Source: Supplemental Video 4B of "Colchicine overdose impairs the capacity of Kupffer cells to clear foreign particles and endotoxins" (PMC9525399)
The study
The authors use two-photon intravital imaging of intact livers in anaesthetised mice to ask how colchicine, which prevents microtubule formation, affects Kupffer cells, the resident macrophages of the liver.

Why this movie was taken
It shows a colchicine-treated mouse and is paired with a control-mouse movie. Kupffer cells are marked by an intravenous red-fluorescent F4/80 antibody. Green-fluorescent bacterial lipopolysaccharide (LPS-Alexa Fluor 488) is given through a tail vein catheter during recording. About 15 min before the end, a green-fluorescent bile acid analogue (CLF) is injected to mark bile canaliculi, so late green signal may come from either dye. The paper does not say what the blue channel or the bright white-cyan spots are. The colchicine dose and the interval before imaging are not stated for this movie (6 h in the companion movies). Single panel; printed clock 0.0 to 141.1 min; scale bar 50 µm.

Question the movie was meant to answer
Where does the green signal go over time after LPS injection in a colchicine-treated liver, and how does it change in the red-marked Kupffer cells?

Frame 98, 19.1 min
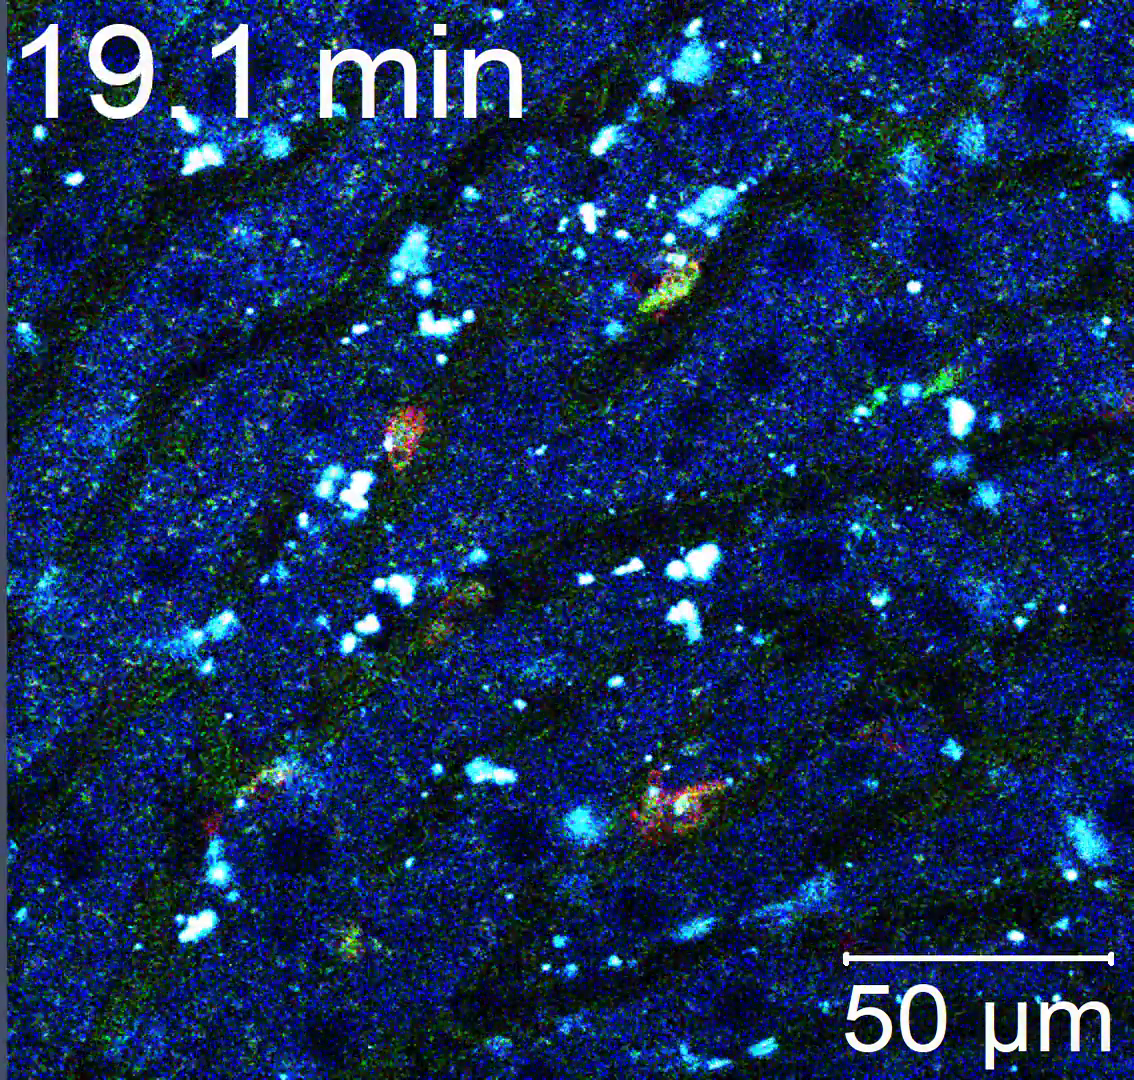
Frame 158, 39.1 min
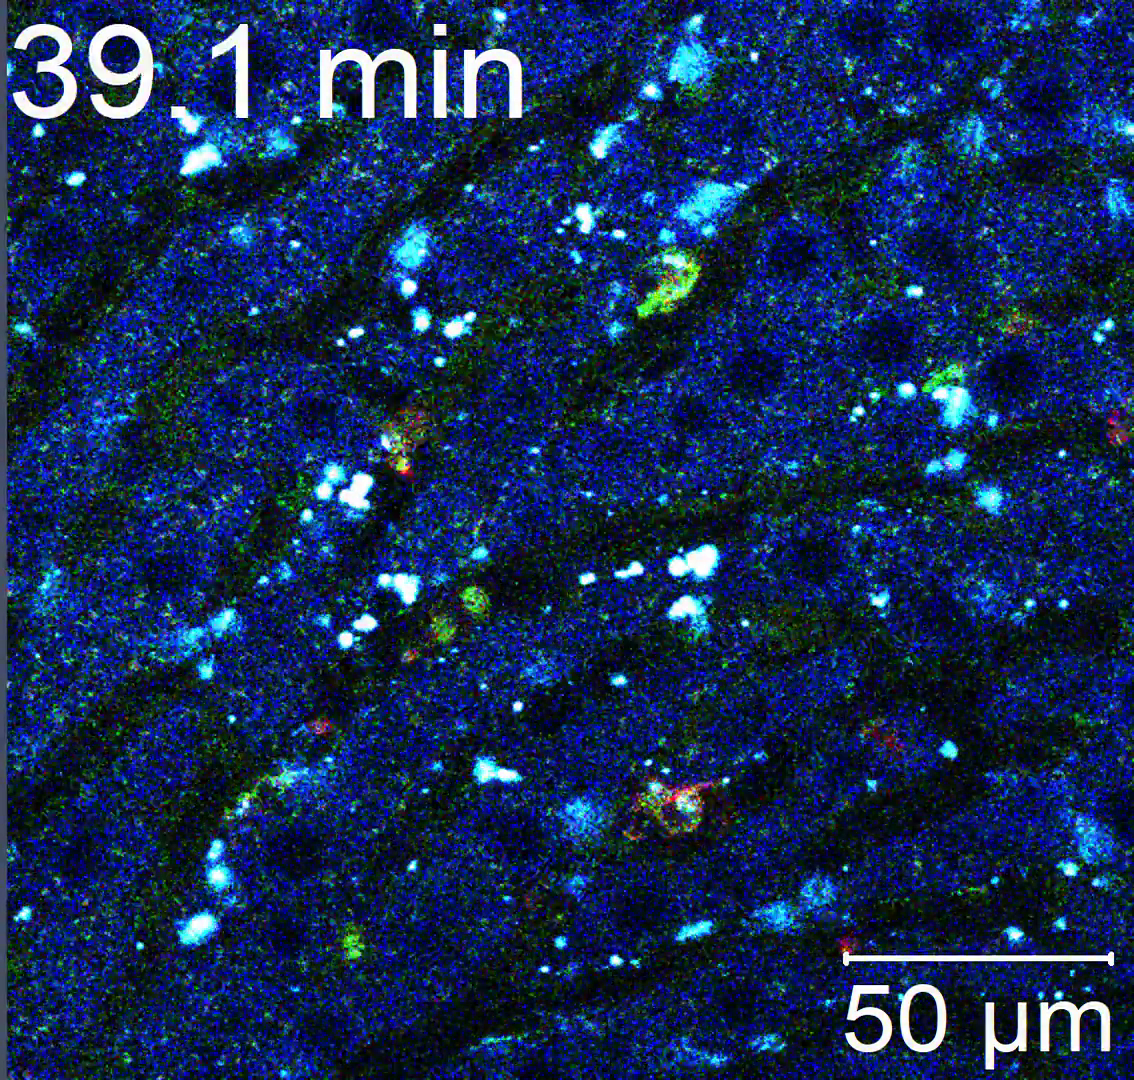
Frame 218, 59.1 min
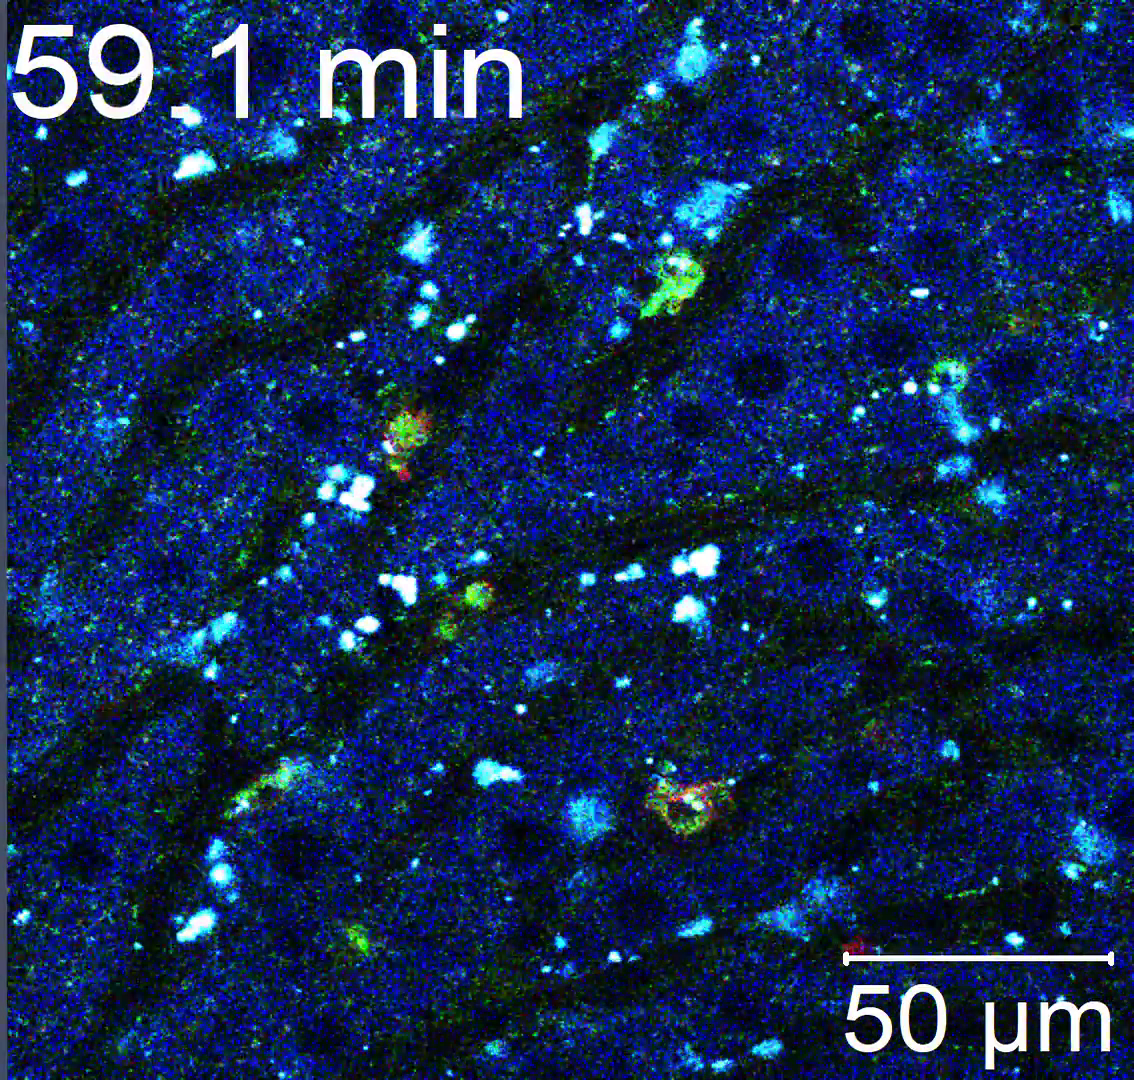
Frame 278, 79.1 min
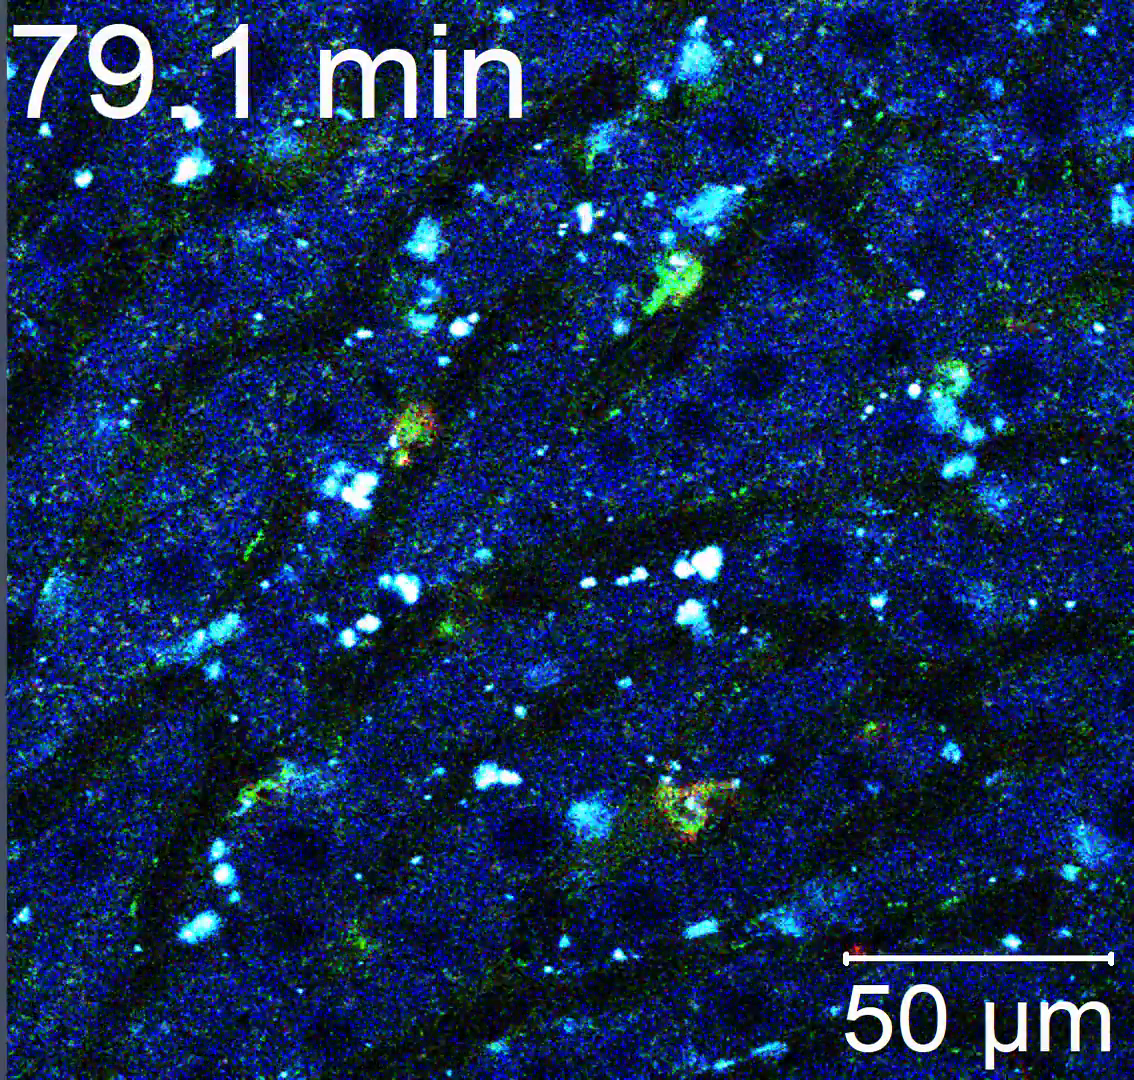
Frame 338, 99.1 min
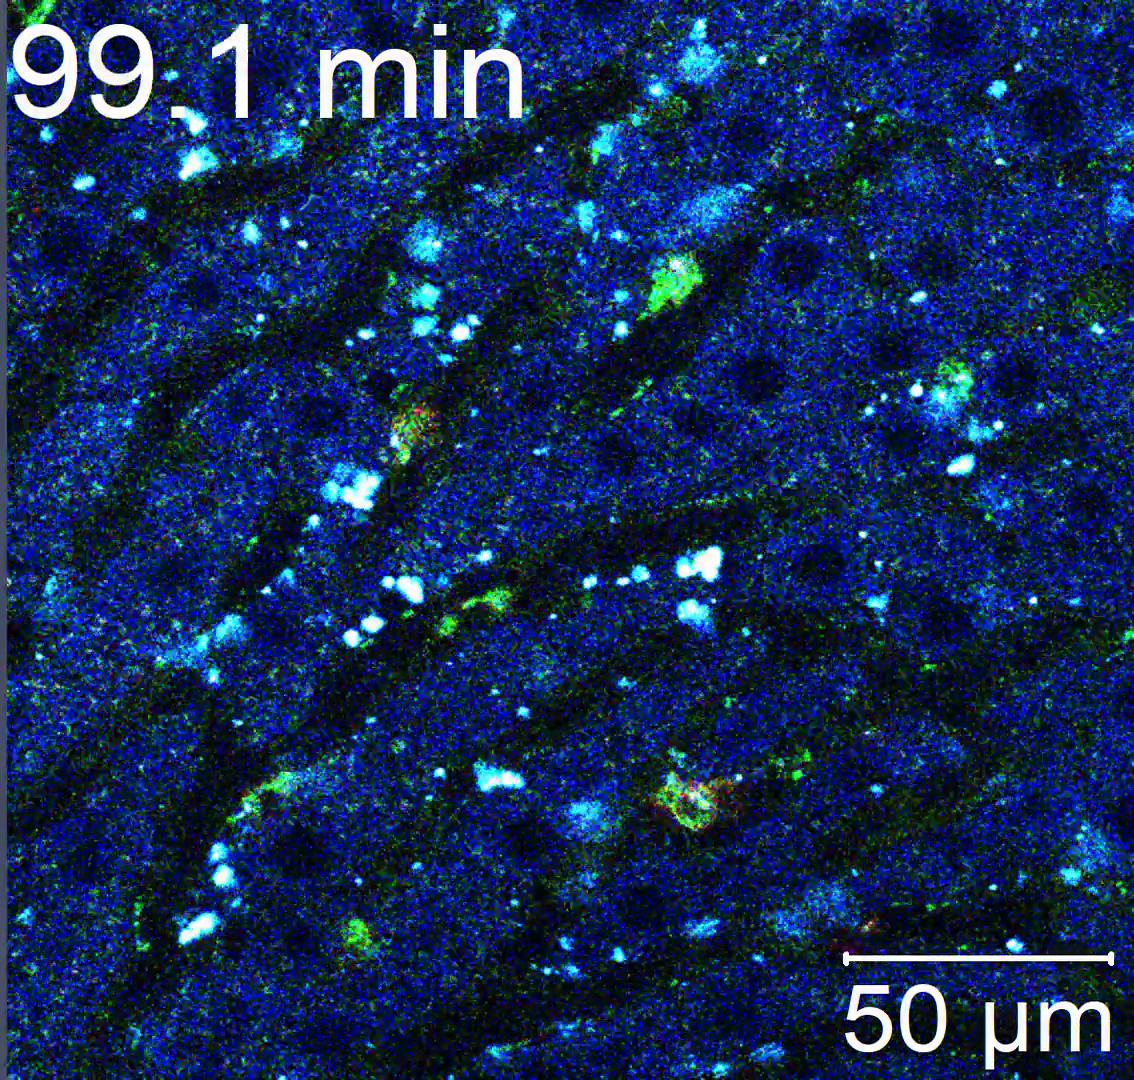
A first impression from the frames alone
Bile secretion works within minutes for CLF, yet LPS barely reaches the same canaliculi in two hours. Frames: canalicular sites show at most a trace of LPS by 117-122 min, and hepatocytes show no clear LPS gain although LPS persists in blood. CLF enters at 122.5 min and marks canaliculi from about 123.4 min. Established knowledge: small bile acid analogues cross hepatocytes on membrane transporters, while large cargo depends more on endocytosis and vesicle transport along microtubules. Inference: colchicine may separate the two routes, sparing transporter secretion and blocking vesicular transcytosis of LPS. My earlier comparison with the paired control found clearer canalicular LPS there. The doses and brightness of LPS and CLF differ, so the contrast is not quantitative.

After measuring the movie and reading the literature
Bile dye enters promptly, then clears slowly, after colchicine
In one colchicine-treated mouse liver a bile-acid dye reaches the bile channels in about a minute but leaves the liver cells about half as fast as in the one paired control, while labelled bacterial LPS is almost invisible in the bile channels of both livers after two hours.

What failed comes first. The claim needs canalicular LPS to rise more in the control than after colchicine. With each tile realigned, the rise from before LPS was up in 24 of 39 control tiles and 17 of 36 colchicine tiles; the difference was 2.6+-2.7 units by means and 0.3+-3.0 by medians. A weaker comparison from 60 minutes favours the control (p about 0.03-0.05 over tiles), but there alignment is poorest. Each arm is one mouse. These movies therefore do not establish a colchicine-specific loss of biliary LPS, although they do not exclude one.

The first reader's description of the colchicine movie is sound. At sites later filled by CLF, green contrast was 0.74+-0.98 before LPS and 0.80+-0.75 just before CLF, with 17 of 33 tiles positive, against 126 after CLF. A synthetic 2% of the CLF pattern would have added about 2 units; a blue-corrected version does rise by 2.4+-0.9, so a trace remains possible. Sinusoidal green was still above its starting value at two hours.

The control shows the same ordering: about 7 units of pre-CLF contrast against 152 for CLF. Its signal lies best at the true mask position of 289 tested, yet 28 of 39 tiles were already positive before LPS. Most of the contrast is thus what a liver normally does with a carrier substrate and a large particle. The nearest opened paper shows the same two speeds in healthy liver for CLF and endocytosed dextran.

The clearest difference between these two movies lies in CLF itself. Entry into canaliculi was equally prompt, 0.90 and 0.87 min. Hepatocytes then emptied more slowly after colchicine: 45% against 21% of peak remained at 14 min, and median half-decay was 9.0 min in 154 patches against 4.0 min in 156, also at matched brightness. 'Transporter secretion spared' is therefore too strong. Reduced delivery of canalicular transporters along microtubules is a plausible cause, untested here. Against a drug effect, the colchicine field has a steep left-right gradient, and a healthy-mouse half-life of 34 min is published at a higher dose.

Uptake and transcytosis of LPS cannot be separated, since cytoplasmic green rose in neither movie.

The authors already state that colchicine blocked biliary LPS clearance; Fig. 7A has a canalicular column, and the supplement uses CLF as a landmark. No CLF kinetics were found. Slow CLF emptying is what is left as new, in one mouse, and would need several mice with zonal decay curves and collected bile.

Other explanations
1. Colchicine blocks vesicular LPS transfer and spares carrier export (first reader). FOR: authors' statement; tubulin lost in hepatocytes from 0.25 mg/kg; flat colchicine contrast. AGAINST: difference in rise between movies is 2.6+-2.7 units; CLF emptying is not spared. 0.2 as stated.
2. Carrier export is itself slowed by colchicine. FOR: half-decay 9.0 vs 4.0 min, at matched brightness too; microtubule-dependent ABCB11 delivery in cultured hepatocytes; raised ALT/AST and gallbladder bile at 1 mg/kg and above. AGAINST: one mouse per arm; strong left-right gradient; ALP not significantly raised at 2 mg/kg; published healthy half-life of 34 min at 2.5 mg/kg. About 0.5.
3. Zonation, CLF loading, flow or mouse-to-mouse variation explains slow emptying. FOR: gradient and published range above. AGAINST: persists at matched peak brightness. About 0.4.
4. Reduced LPS uptake by hepatocytes. FOR: supplement says uptake compromised; LDLR-dependent uptake known. AGAINST: no cytoplasmic rise in either movie, so not separable here. About 0.3.
5. Control canalicular signal is drift, focus or pericanalicular autofluorescence. FOR: positive before LPS in 28 of 39 tiles; rise fades in well-aligned tiles. AGAINST: true mask position best of 289. About 0.45.
6. Free or degraded dye in control bile: no data, about 0.2.

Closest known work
NEAREST: PMC5316407 (opened). Same dye and imaging approach in healthy liver: CLF to canaliculi in minutes; endocytosed dextran in vesicles, in canaliculi from about 15 min. No colchicine or LPS. Left as new: CLF decay in a colchicine-treated liver, one mouse.
PMC9525399 (source, opened): states the LPS block without numbers; no CLF comparison.
PMC3958433 (passages): nocodazole blocks microtubule-dependent ABCB11 delivery in cultured hepatocytes; different drug and readout.
PMC7924332 (passages): review; microtubule disruption inhibits ABCB11 cycling, LPS may retrieve ABCC2/ABCB11.
PMC4582071 (passages): review of direct and transcytotic canalicular routes.
PMC4865154 (passages): LDLR-dependent hepatocyte LPS uptake; no match for bile terms.
Older work on colchicine and biliary secretion is recalled as a lead only; searches found no open paper.

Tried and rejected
My first reading, that control and colchicine differ in canalicular LPS, was narrowed: with tile-wise alignment the difference in rise is 2.6+-2.7 units (means) and 0.3+-3.0 (medians); only the comparison from 60 min reaches p<0.05, over tiles not mice, and at the poorest control alignment. Blue-bleed correction lifts all values including those before LPS; it gives a colchicine rise of 2.4+-0.9 and a control rise of 6.1+-1.3. The 95th-percentile contrast falls in colchicine (2.1 to -4.7) and is high before LPS in control (10.9 to 13.6), so puncta contribute. Whole-frame means not useful. A check returned nothing; rerun as a check. Absolute canalicular CLF not compared because 24-31% of core pixels saturate. Not runnable: more mice, LPS in collected bile, gain-matched exposure, zonal markers.

